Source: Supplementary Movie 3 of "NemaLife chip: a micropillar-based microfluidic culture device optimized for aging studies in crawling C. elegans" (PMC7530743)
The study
The authors build a PDMS microfluidic chip for keeping C. elegans through adult life, with daily washing to remove progeny and feeding with E. coli. They compare chambers with micropillars, where worms crawl, to chambers of the same overall design without pillars, where worms swim.

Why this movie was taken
It records the progeny-washing step in one pillar-less chamber holding adults and their progeny (wild type in this part of the study; strain and age are not stated for the movie). Buffer (S-complete in the wash protocol) is pushed through by hand syringe. Greyscale, single view, no fluorescent marker described; bright specks may include bacterial aggregates. The narrow parallel slits in the outlet at the bottom are the sieve channel (slits 25-30 µm wide, 750 µm long by design), intended to hold back adults and let eggs and young larvae through. The sideways label appears to read VIII. The field of view shifts during the movie. Frame interval and scale bar are not given.

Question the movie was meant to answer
When buffer is flushed through a chamber without pillars, what happens to the adults and to the progeny, and where does each go?

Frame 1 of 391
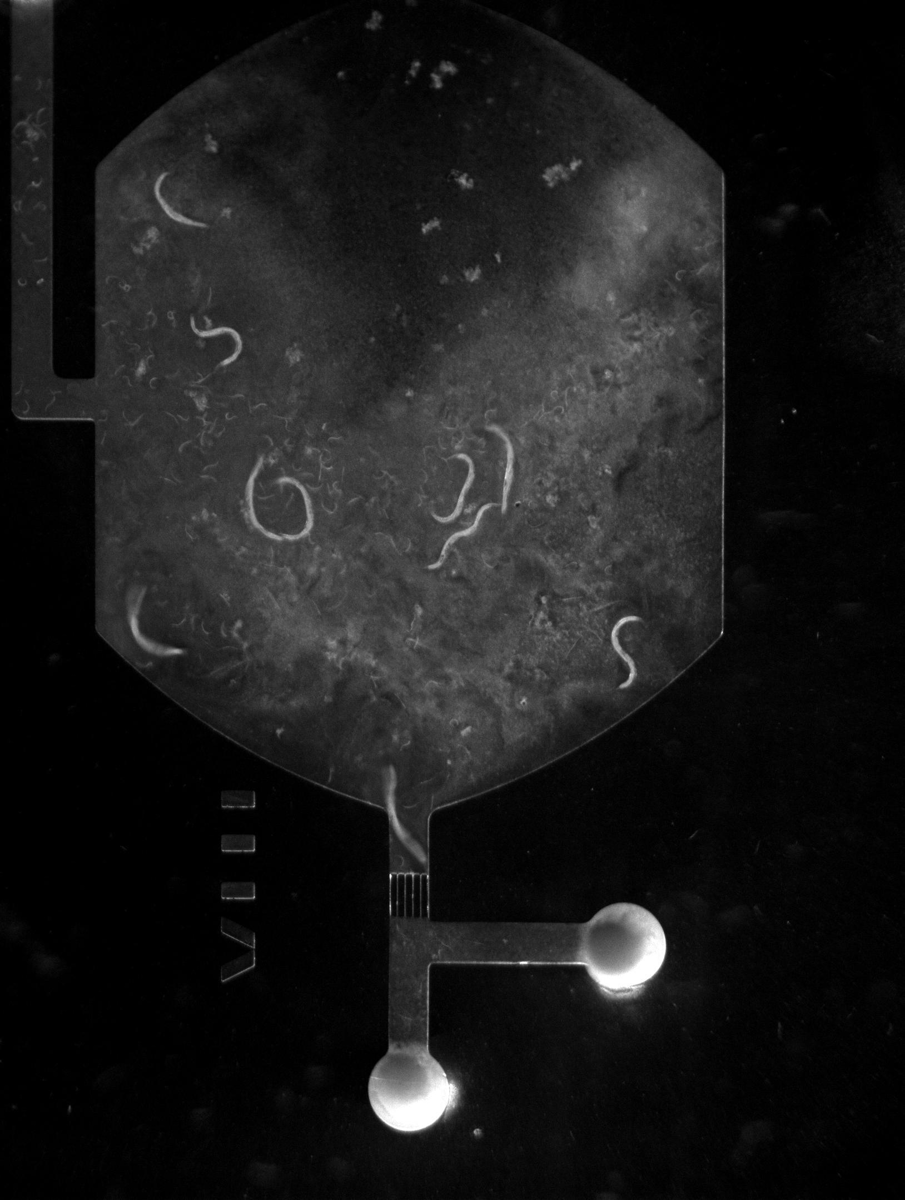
This chamber holds a small population of *C. elegans* at two life stages, and the wash is about to sort them by body width. About ten adults share the fluid with many far smaller, thin, curved larvae, the offspring that self-fertile hermaphrodites produce during early adulthood. Left in place, the progeny would eat the food and eventually become hard to tell from their parents, which would spoil an ageing cohort. An adult is known to be several times wider than a newly hatched larva, so the 25-30 µm slits should stop adults and pass young larvae. Small curved bodies, probably larvae, already lie in the outlet junction beyond the slits, where no adult is seen. Without pillars to push against, adults must swim, and buffer flow could carry them wherever it goes.

For now the chamber is still crowded. Adults lie dispersed in C-shaped and S-shaped postures, consistent with swimming bends, and what looks like one large coil is probably two adults meeting end to end. Larvae cluster in the left and central chamber, and some occupy the side channel. Cloudy material, probably *E. coli* food with clumps, fills much of the lower and right chamber; the clearer upper centre may mean that buffer has begun entering, or just uneven food. One adult already lies in the outlet neck with one end near the sieve, having either swum or been drawn there.

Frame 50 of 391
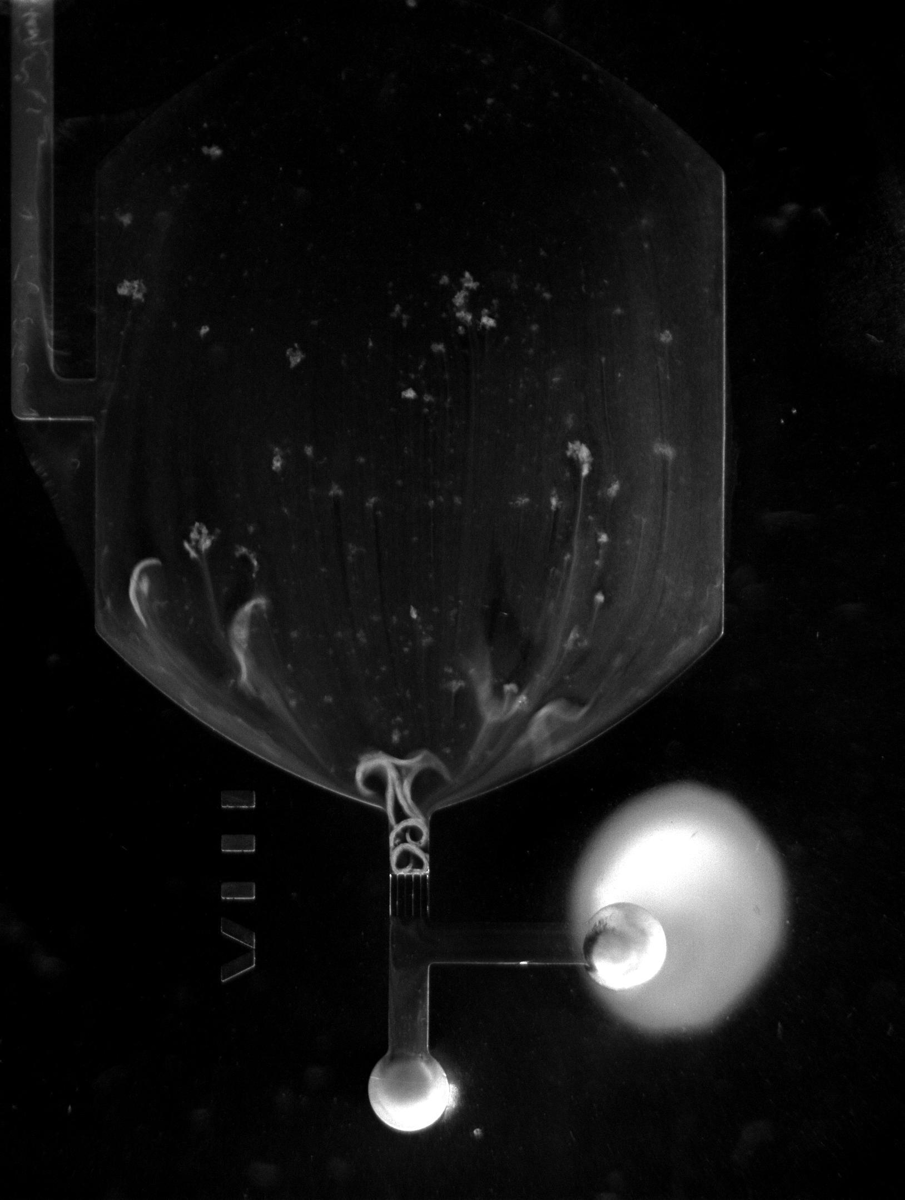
The buffer flush is now overpowering the worms' swimming and sorting them by size. At first the adults bent and uncurled while nearby food clumps stayed put, so they were moving under their own muscle power in still fluid; the clear upper centre was therefore probably uneven food, not current inflow. In that stillness a larva beyond the sieve bent from frame to frame, so living progeny were already past the slits, having either slipped through or hatched there. Then the flow started abruptly, drew food into streaks that converge on the outlet, washed the junction clear and swept adults along.

About five adults now pile up at the neck, looped and folded against the sieve, which shows that their bodies are too wide to follow the fluid. The stragglers, farther out to both sides, are being dragged downstream, probably in slower flow.

Most larvae have disappeared from the main chamber as cloudy effluent wells from the side port. They probably left with the bacteria, though individual passage through the slits is not resolved. Not all went that way: larvae in the side channel are being pushed away from the chamber, toward that channel's own port. Fluid also spreads outside the left chamber wall, probably where pressure lifts the soft PDMS, and a larva lies in that gap. Pressure is therefore sending some fluid and progeny upstream of the sieve instead of through it.

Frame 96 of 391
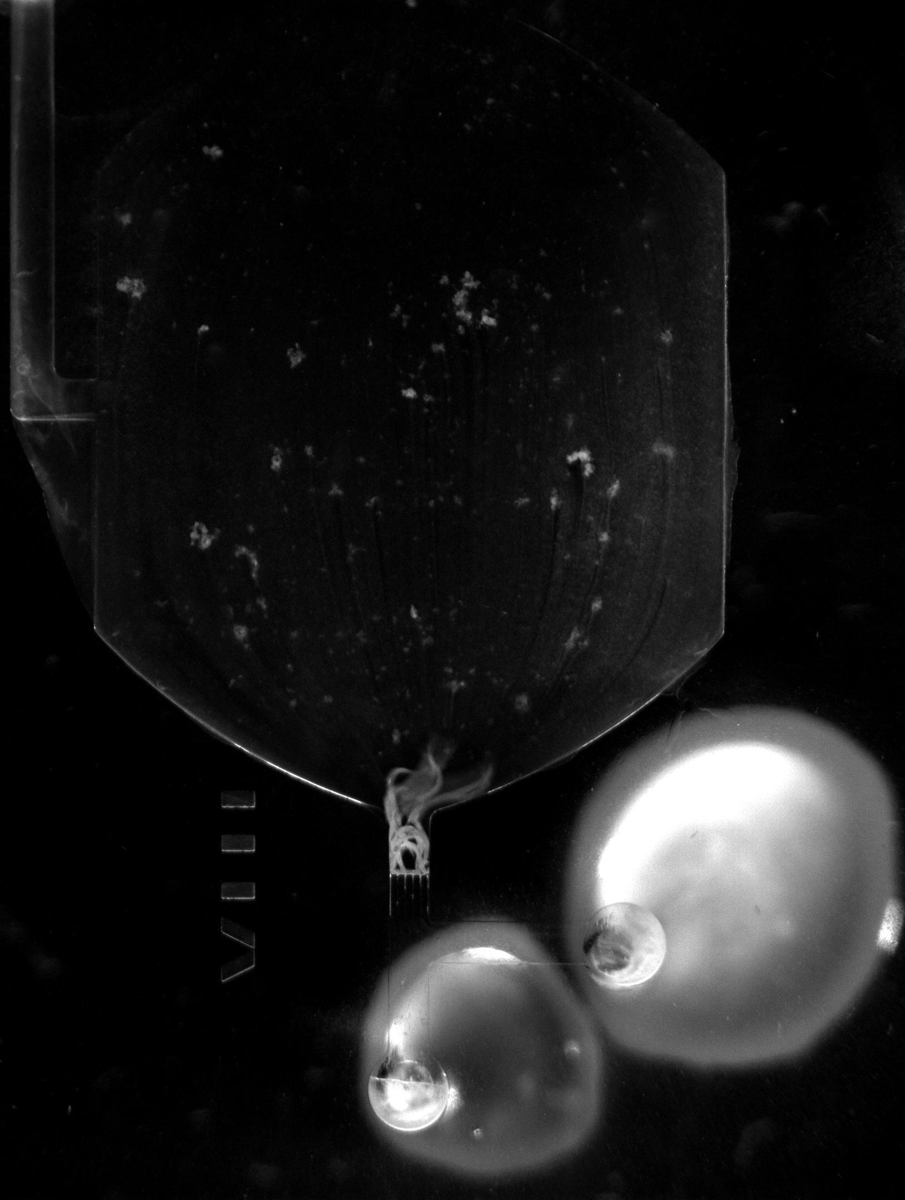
The flush has now gathered essentially all the adults at the sieve, while the fluid around them is exchanged for cleaner buffer. Those near the midline reached the neck first; the last straggler, still C-shaped, slid slowly along the left wall before joining them, as expected if flow is slower near a wall and swimming cannot hold position without pillars.

The adults pack into a tangle whose inner bodies fold against the slits, and none is seen beyond them. Their free ends trail upstream, blurred, and swing from side to side. Some spread away from the converging stream, so they are probably still thrashing, though flow could also flutter them.

Buffer keeps moving through the crowded neck: the first effluent pool enlarges, then a second, clearer one wells from the lower port, suggesting that most suspended bacteria have gone. Attached food clumps hold their places. Larvae are no longer distinct in the main chamber, but the side channel did not empty through the sieve: its food and most of its larvae moved the other way, up toward its own port and out of view, as buffer pushed in behind them. A few larvae stay at its bend, and at least one remains in the gap outside the left wall. Those progeny have been displaced, not yet removed.

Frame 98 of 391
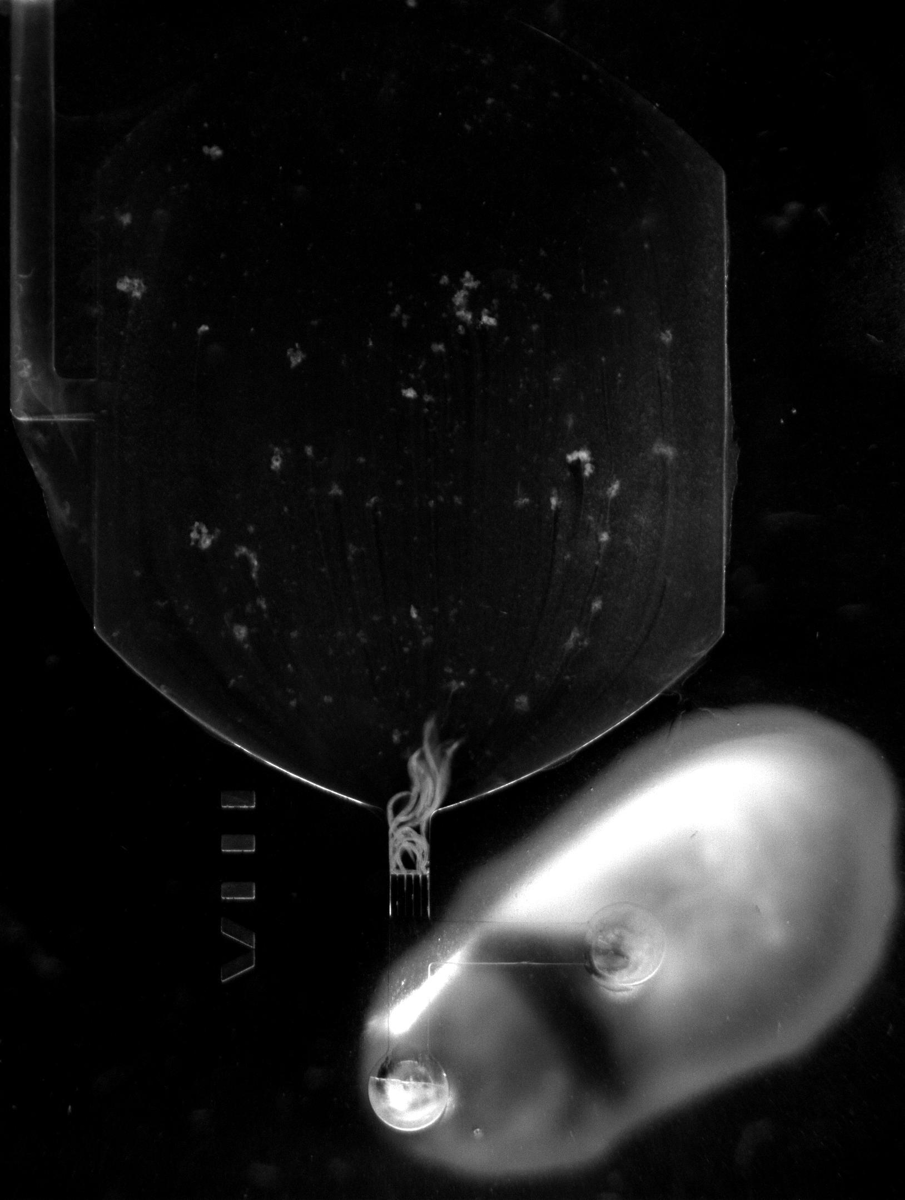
The adults stay trapped at the sieve while fluid that has passed it pools outside the chamber. Their inner bodies keep the same folded loops against the slits, so the retaining force has not visibly relaxed, and none is seen downstream. Their free ends are more mobile: one that reached sideways along the chamber wall swings in, and the ends gather into a narrower, wavy bundle pointing upstream. The ends move while the loops stay put, so the adults are probably still bending actively wherever they are not pinned, though flutter in the current remains possible.

Outside, the two effluent drops touch and abruptly fuse, almost certainly through surface tension rather than anything the worms do. Their contents can now mix, so later cloudiness near either port will no longer show cleanly what is leaving the chamber. Larvae are not resolved in the merged pool, and the attached food clumps have not moved.

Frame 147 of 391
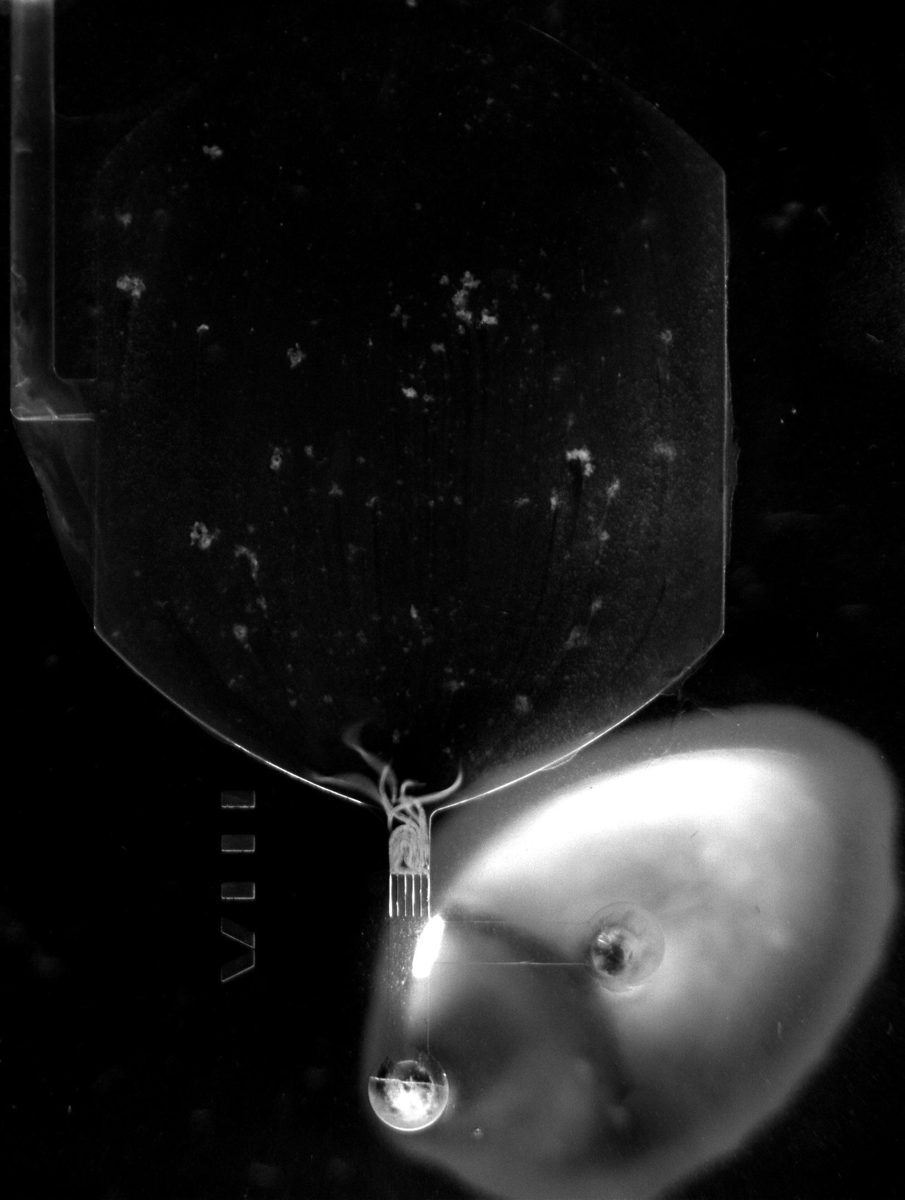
The adults remain alive and held at the sieve while buffer probably continues to pass them, but less freely. Their free ends lean one way, sweep to the other side, gather, then splay in opposite directions along both chamber walls. A shared current would tend to point them all toward the outlet, so this favours active body bending over passive flutter. The thrashing frees none of them: their pinned midbodies pack into tighter, narrower arches, as expected if flow keeps pressing flexible bodies against slits they cannot enter. No adult appears beyond the sieve.

The merged pool spreads outward ever more slowly, while the fluid-filled gap outside the left wall stays open. Pressure therefore seems to persist as outflow falls, which suggests that the packed bodies are partly plugging their own sieve, although a gentler push on the syringe would also slow the pool. Darker, probably cleaner fluid occupies the side port, consistent with most suspended bacteria having already left. Several smaller food deposits fade while the large clumps hold, suggesting that the wash erodes weakly attached bacteria. A fine granular haze grows near the lower right wall, perhaps bacteria lingering in slow flow, though light scattered by the pool could contribute.

Larvae are not resolved in the main chamber or effluent, but some stay gathered at the bend of the side channel, where the fluid now hardly advances.

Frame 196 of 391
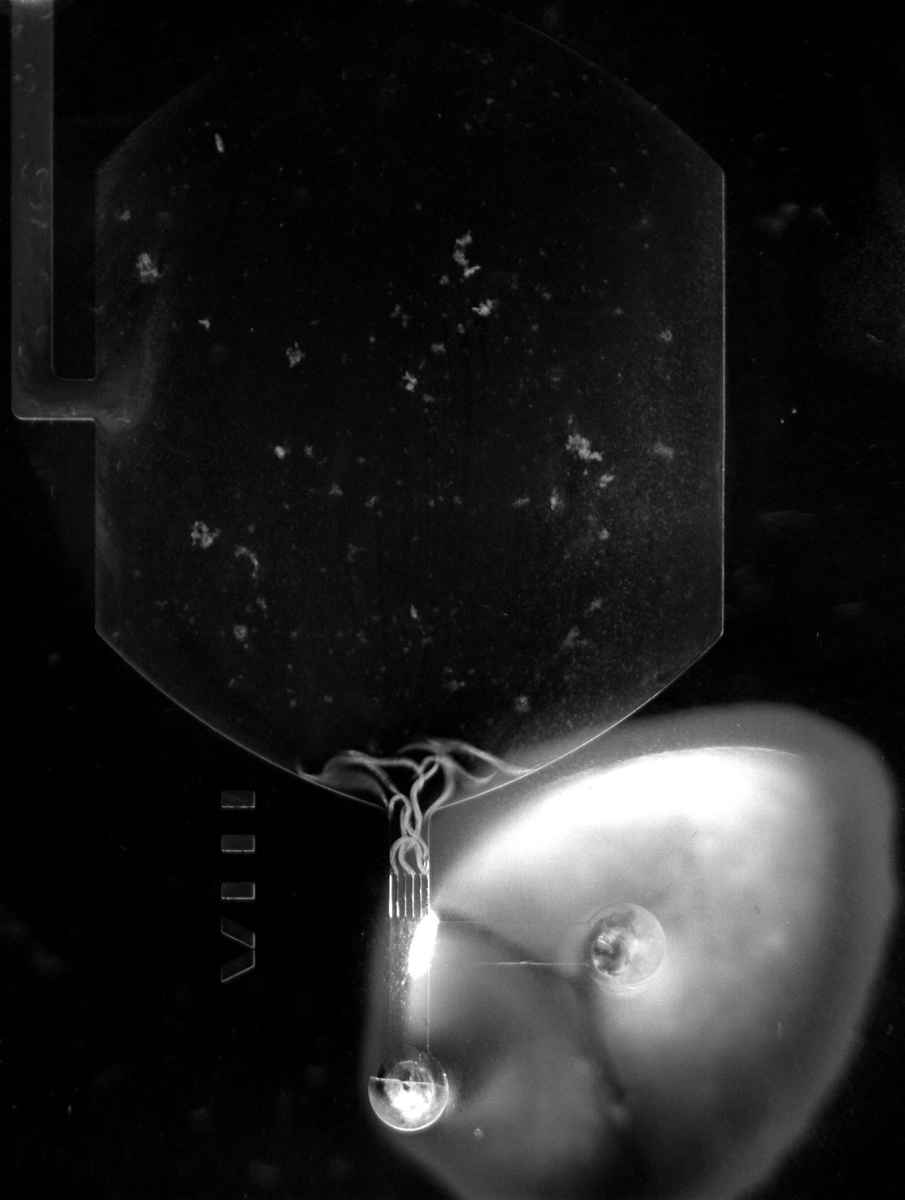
The adults loosen from the sieve, probably because the syringe pressure has dropped. For most of the interval their midbodies stay tightly arched while their free ends gather, sweep across and splay. The food then gives the first sign of release: several large clumps swing upstream within a few frames and the dark wakes behind them disappear, as expected if tethered bacterial aggregates recoil once drag falls. Only after that do the arches open and longer stretches of body extend back into the chamber, with some ends reaching along both walls. The bodies had fought the sieve without getting free, so a weaker current, not stronger thrashing, best explains the change.

The same release sends progeny back. Flow in the side channel reverses with the clumps: cloudy fluid and larvae that had been driven toward its port stream down again, fast at first and then slower. Haze spills from its mouth into the chamber, and small curved larvae now crowd that mouth. The fluid-filled gap outside the left wall is fading, so the lifted PDMS is probably settling back and pressure stored in the chip, or in whatever fills the port, drives the return. No adult has passed the sieve.

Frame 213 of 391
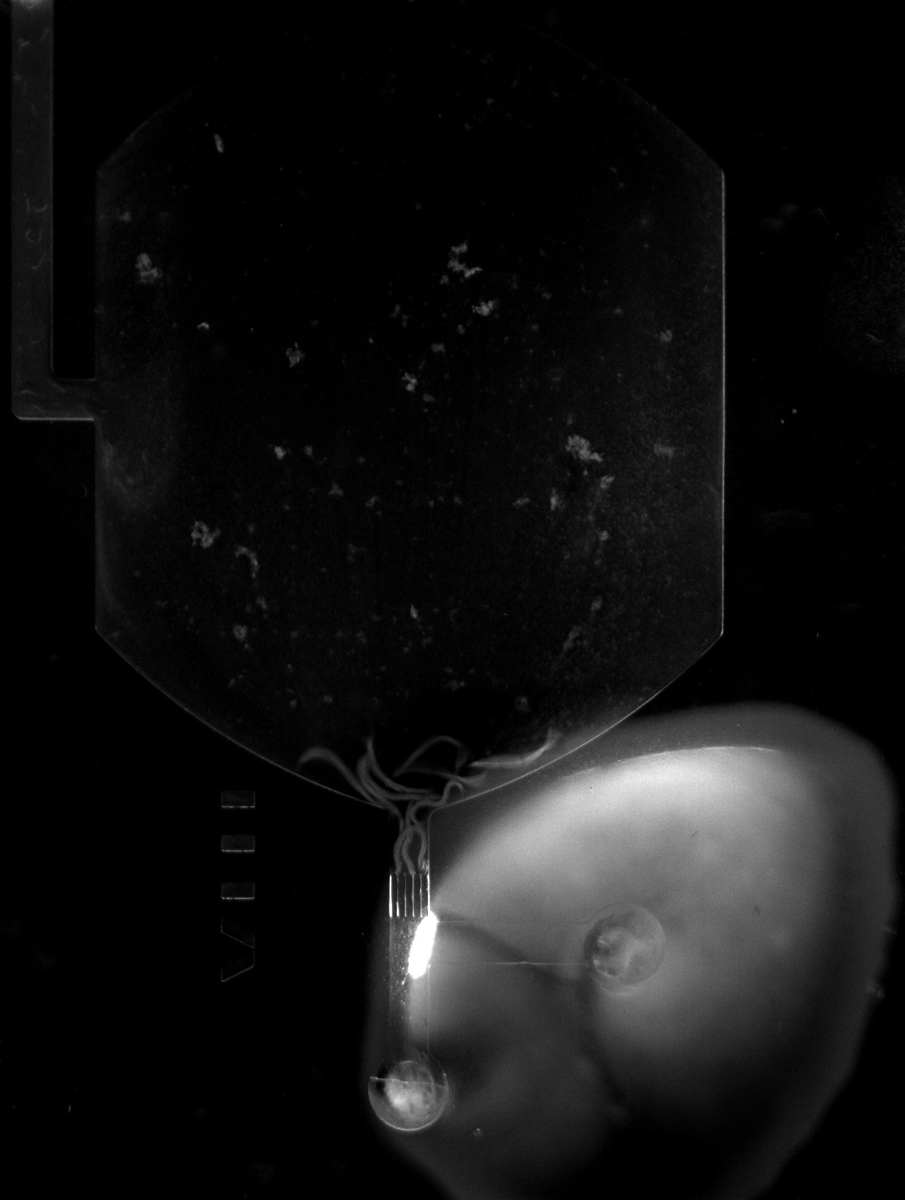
The adults gain slack at the sieve while larvae are carried back into the chamber. Fewer bodies now remain against the slits, in two or three rounded arches that hold their shape for most of the interval and loosen further near its end. Meanwhile the free ends never rest. They splay along both walls, curl into full loops in the chamber, then spread low again, with different bodies bending in different directions. That fits active thrashing in a weakened current. The adults remain bunched at the neck, with none visible past the slits.

At the side-channel mouth, several larvae ride the front of the hazy plume round the corner into the main chamber and on down beside the left wall, changing shape as they go. They are therefore probably alive, and the drop in pressure is undoing part of the wash by returning progeny and bacteria together. More larvae follow down the channel, more slowly as the return flow fades. Another keeps bending outside the left wall, stranded where fluid had spread. The whole scene dims together, including the label, so the fading haze cannot be read as further clearance.

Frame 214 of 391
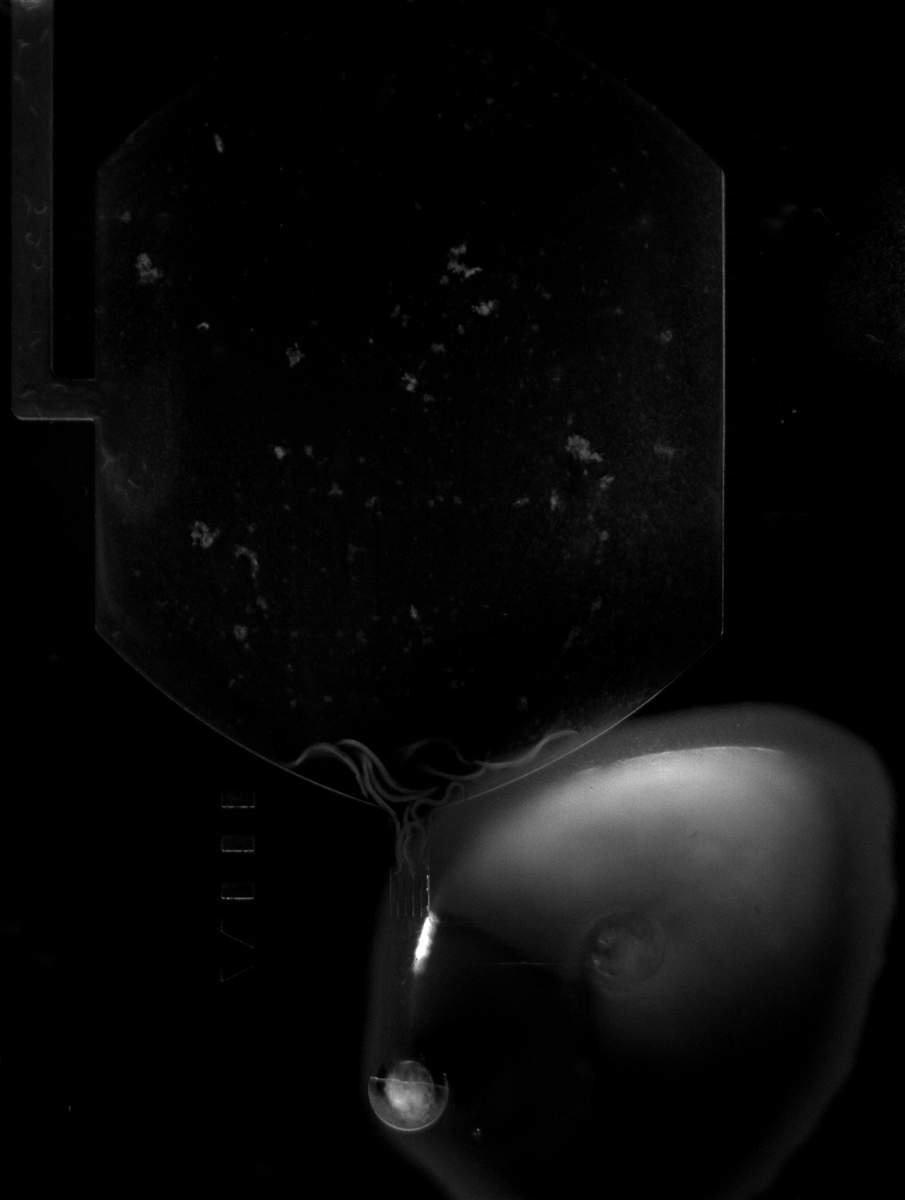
The adults keep bending but stay held at the sieve. Over this single step, one free end that curled up into the chamber straightens along the right wall, while those on the left flatten into waves along theirs. The strands in the neck remain bunched above the slits, perhaps slightly looser, and no adult appears beyond them. The free ends change no more than between other neighbouring frames, so this is simply the usual vigour of their thrashing.

At the side-channel mouth, the plume and the larvae inside it barely advance in this step, as expected now that the return flow has weakened. Curved larvae remain beside the left wall within the chamber, and more lie in the channel behind them. The pool and sieve darken sharply with the lighting, so this is not evidence of clearance.

